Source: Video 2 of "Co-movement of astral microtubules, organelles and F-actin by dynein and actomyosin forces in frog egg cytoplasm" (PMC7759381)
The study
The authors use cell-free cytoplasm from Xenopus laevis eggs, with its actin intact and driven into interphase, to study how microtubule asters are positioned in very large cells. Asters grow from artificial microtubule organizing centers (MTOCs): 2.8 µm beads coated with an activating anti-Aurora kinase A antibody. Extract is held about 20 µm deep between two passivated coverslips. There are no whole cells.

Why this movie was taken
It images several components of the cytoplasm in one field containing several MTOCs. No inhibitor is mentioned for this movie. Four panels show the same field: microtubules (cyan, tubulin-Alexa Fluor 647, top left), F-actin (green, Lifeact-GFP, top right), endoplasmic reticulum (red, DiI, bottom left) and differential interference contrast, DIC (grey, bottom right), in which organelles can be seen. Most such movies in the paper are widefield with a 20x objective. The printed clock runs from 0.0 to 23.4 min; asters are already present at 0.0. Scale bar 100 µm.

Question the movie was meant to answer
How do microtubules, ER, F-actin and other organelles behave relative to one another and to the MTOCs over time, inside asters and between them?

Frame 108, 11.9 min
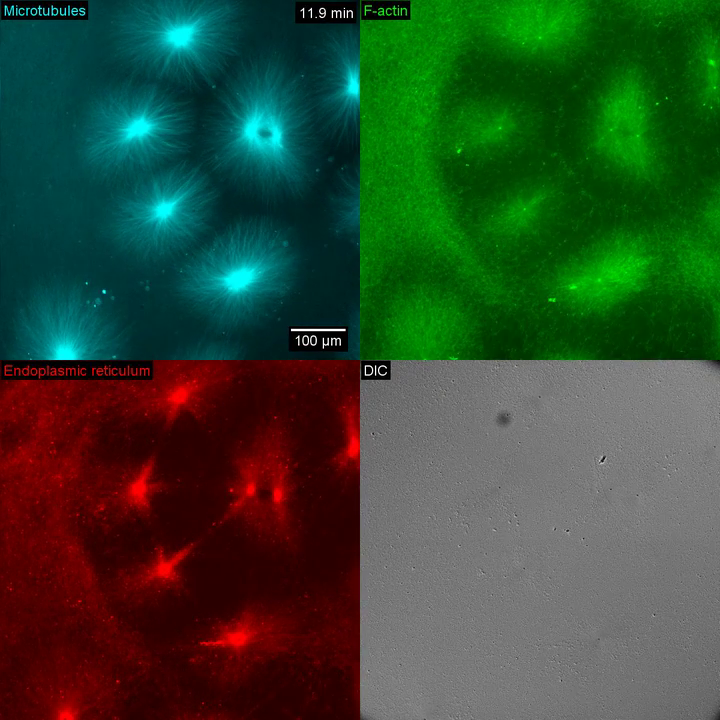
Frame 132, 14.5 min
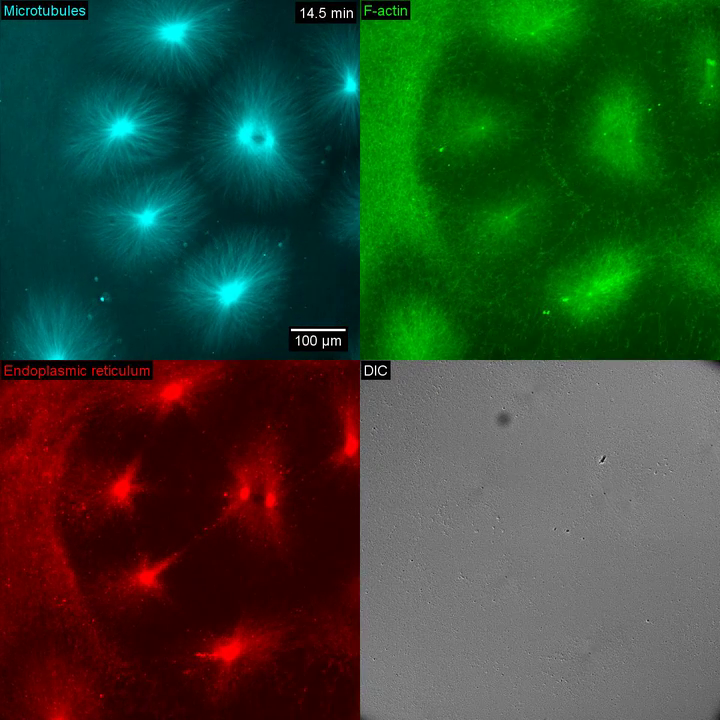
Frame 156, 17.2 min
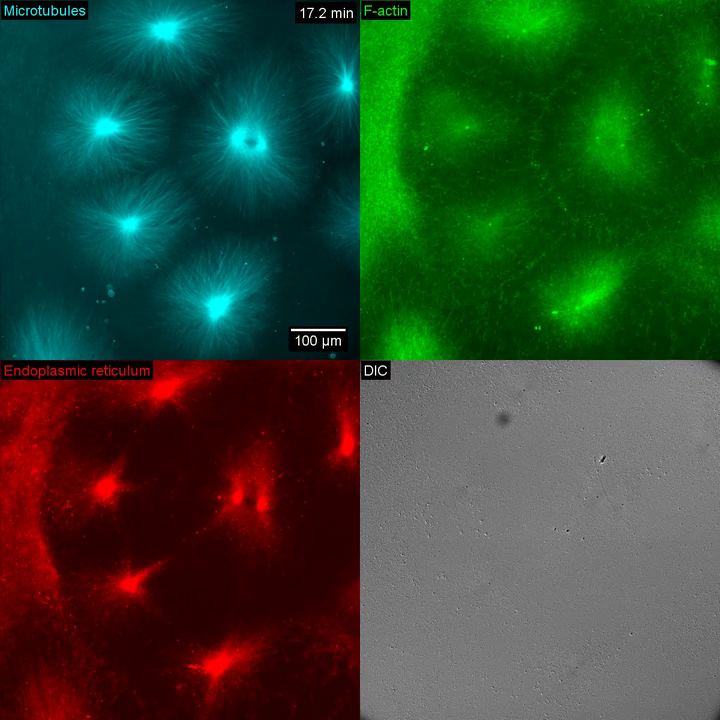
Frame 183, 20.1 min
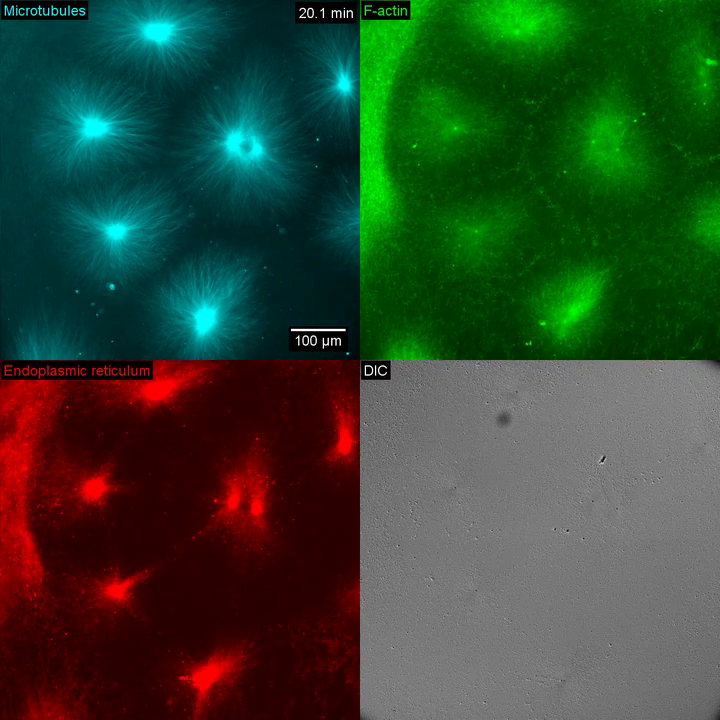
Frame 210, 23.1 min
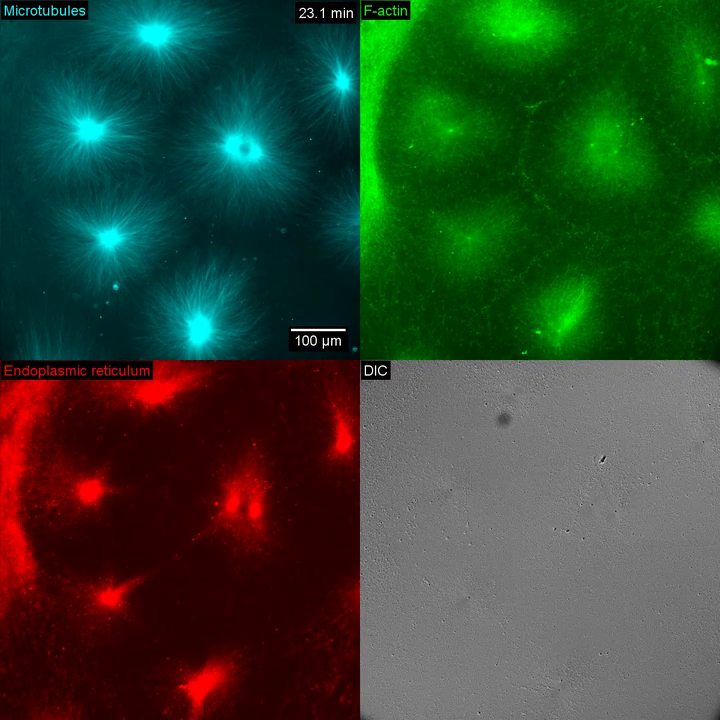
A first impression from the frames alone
Thin punctate F-actin lines form inside zones that had lost bulk F-actin. Seen: borders first lose F-actin. From about 11-12 min, sparse puncta align about midway between asters, form branching lines by about 14.5 min, and persist while the asters continue apart. The lines stay near the midzones and do not follow either actin island. Inference: the boundary may have two zones, with bulk disassembly over a wide band and a narrow line where F-actin is made or retained, resembling a furrow-like signal without a cortex. Gathering of leftover filaments or binding to membrane fragments is also possible. Clearing alone does not explain a stable line.

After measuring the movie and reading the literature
Thin actin line in actin-cleared aster boundaries
In one movie of frog egg cytoplasm, a thin dotted line of filamentous actin is seen along the middle of several boundaries between microtubule asters after those boundaries have lost most of their actin, and it stays there as the asters move apart.

Where two asters meet in frog egg cytoplasm, the boundary is known to lose both microtubules and F-actin. The first reader saw a thin dotted F-actin line appear inside the emptied band. What is missing comes first: CPC, RhoA and turnover were not measured in this movie, and the line was seen in 0 of 4 other movies. The one fair comparison, Video 3, came out negative, though by a weak test.

The line itself is there, in one field. Background-subtracted frames show dotted, branching lines from about frame 100. Against 400 random boxes in the cleared area at frame 135, 3 of 6 boundaries pass the 95% level, 2 of 6 after correction, a fourth is borderline and two side-by-side boundaries have none. The three positive ones adjoin each other around the same close pair. The peak stays within about 11 um of the midpoint while MTOCs separate from 230 to 286 um in the strongest case. The actin islands leave and the line does not. It follows a moving midpoint, so it is not probe stuck to glass.

Does actin build up, or is an older line uncovered? From 8-9.5 to 14-17 min the excess gains 8.6, 6.0, 6.3 and 2.4 grey levels in the four line boundaries. The two boundaries without a line also gain 4.4 and 2.1, because the trough flattens. Build-up is therefore supported in 3 of 4, most clearly in one, and not in the fourth. Early noise would hide a weak line.

The likely cause, inferred, is the midzone. In other samples of this paper the CPC forms a thin line in the actin-poor band, and earlier work, read only through a later paper, reports F-actin on such bundles. The reader's two-zone idea fits but is untested. The main rival is leftover, perhaps membrane-bound, actin. Streaks beside the line move outward by eye, which argues against gathering from the sides. Flow along the zone is reported, however, 60x imaging shows actin curls partly coincident with ER, and a weak actin-ER correlation runs along the line here. I could not tell delivery along the line from assembly in place.

The passages I read describe disassembly alone. Fig. 3B'' shows the late line faintly without comment, and Fig. 3C draws its zone marker over the place. Actin on this structure is a known kind of result. What may be new is its late appearance after clearing and its absence at some boundaries.

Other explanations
1. Leftover or membrane-bound actin collected at the midline, including by flow along the zone (about 25%). For: along-zone inward flow is reported; Video 4 zones hold actin curls partly coincident with ER (r 0.27-0.28, shifted 0.00-0.03); along the line in Video 2 actin-ER r is 0.25 (a3-p, shifted -0.03 to 0.08) and 0.29 (a2-p, shifted -0.15 to 0.15); faint ER midline in two kymographs. Against: no sideways convergence seen; ER spots are few. Bleed-through could contribute to r. Along-line delivery was not resolved.
2. Unmasking of an earlier line by loss of bulk haze and flattening of the trough (about 15%). For: no-line boundaries gain 2.1-4.4 by the same measure, a2-p only 2.4, and early noise reaches about 4. Against: a3-p gains 8.6 and a1-p 6.0 while background changes little.
3. Probe stuck to glass, bleed-through or display change (about 3%). Against: the line keeps to the midpoint, which moves tens of um in the laboratory frame; no matching continuous line in tubulin or ER. Display scaling is untested.
4. Overlapping haze of two islands (about 2%). Against: it is a peak between two troughs.

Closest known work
Nearest opened: PMC12516129 (passages and a long section). It states that Nguyen et al. 2014 found midzone bundles between asters recruit F-actin, and active RhoA on adjacent membrane, within a microtubule-depleted border; its own acentrosomal asters gather moving F-actin puncta and active RhoA. Same: egg extract, F-actin at the midzone structure in a depleted zone. Different: its asters are radial and draw puncta in.
PMC13640693 (passages): F-actin gap over 100 um at the midplane with a thin layer of keratin aggregates at its centre; keratin, not F-actin.
PMC7759381 (source): bulk F-actin clearing.
Nguyen et al. 2014 and Field et al. 2019 were not found by search and not read; they may already show this line.
Left as possibly new: a late line after clearing, and its absence at some boundaries.

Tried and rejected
Unmasking as the whole explanation: disfavoured for a3-p and a1-p, not excluded for a2-p. Sideways gathering: streaks go outward by eye; puncta were not tracked. Tubulin or ER bleed-through as the source of the line. Probe on glass. CPC ridge test in Video 3: no peak (control frame 45: 60.3, 60.5, 61.9, 65.0 moving off the ridge); blurred Video 2 would still show one at similar scale, but alignment bias and compression make this negative weak rather than void. Along-line kymographs were too crowded to separate arrival from birth in place.

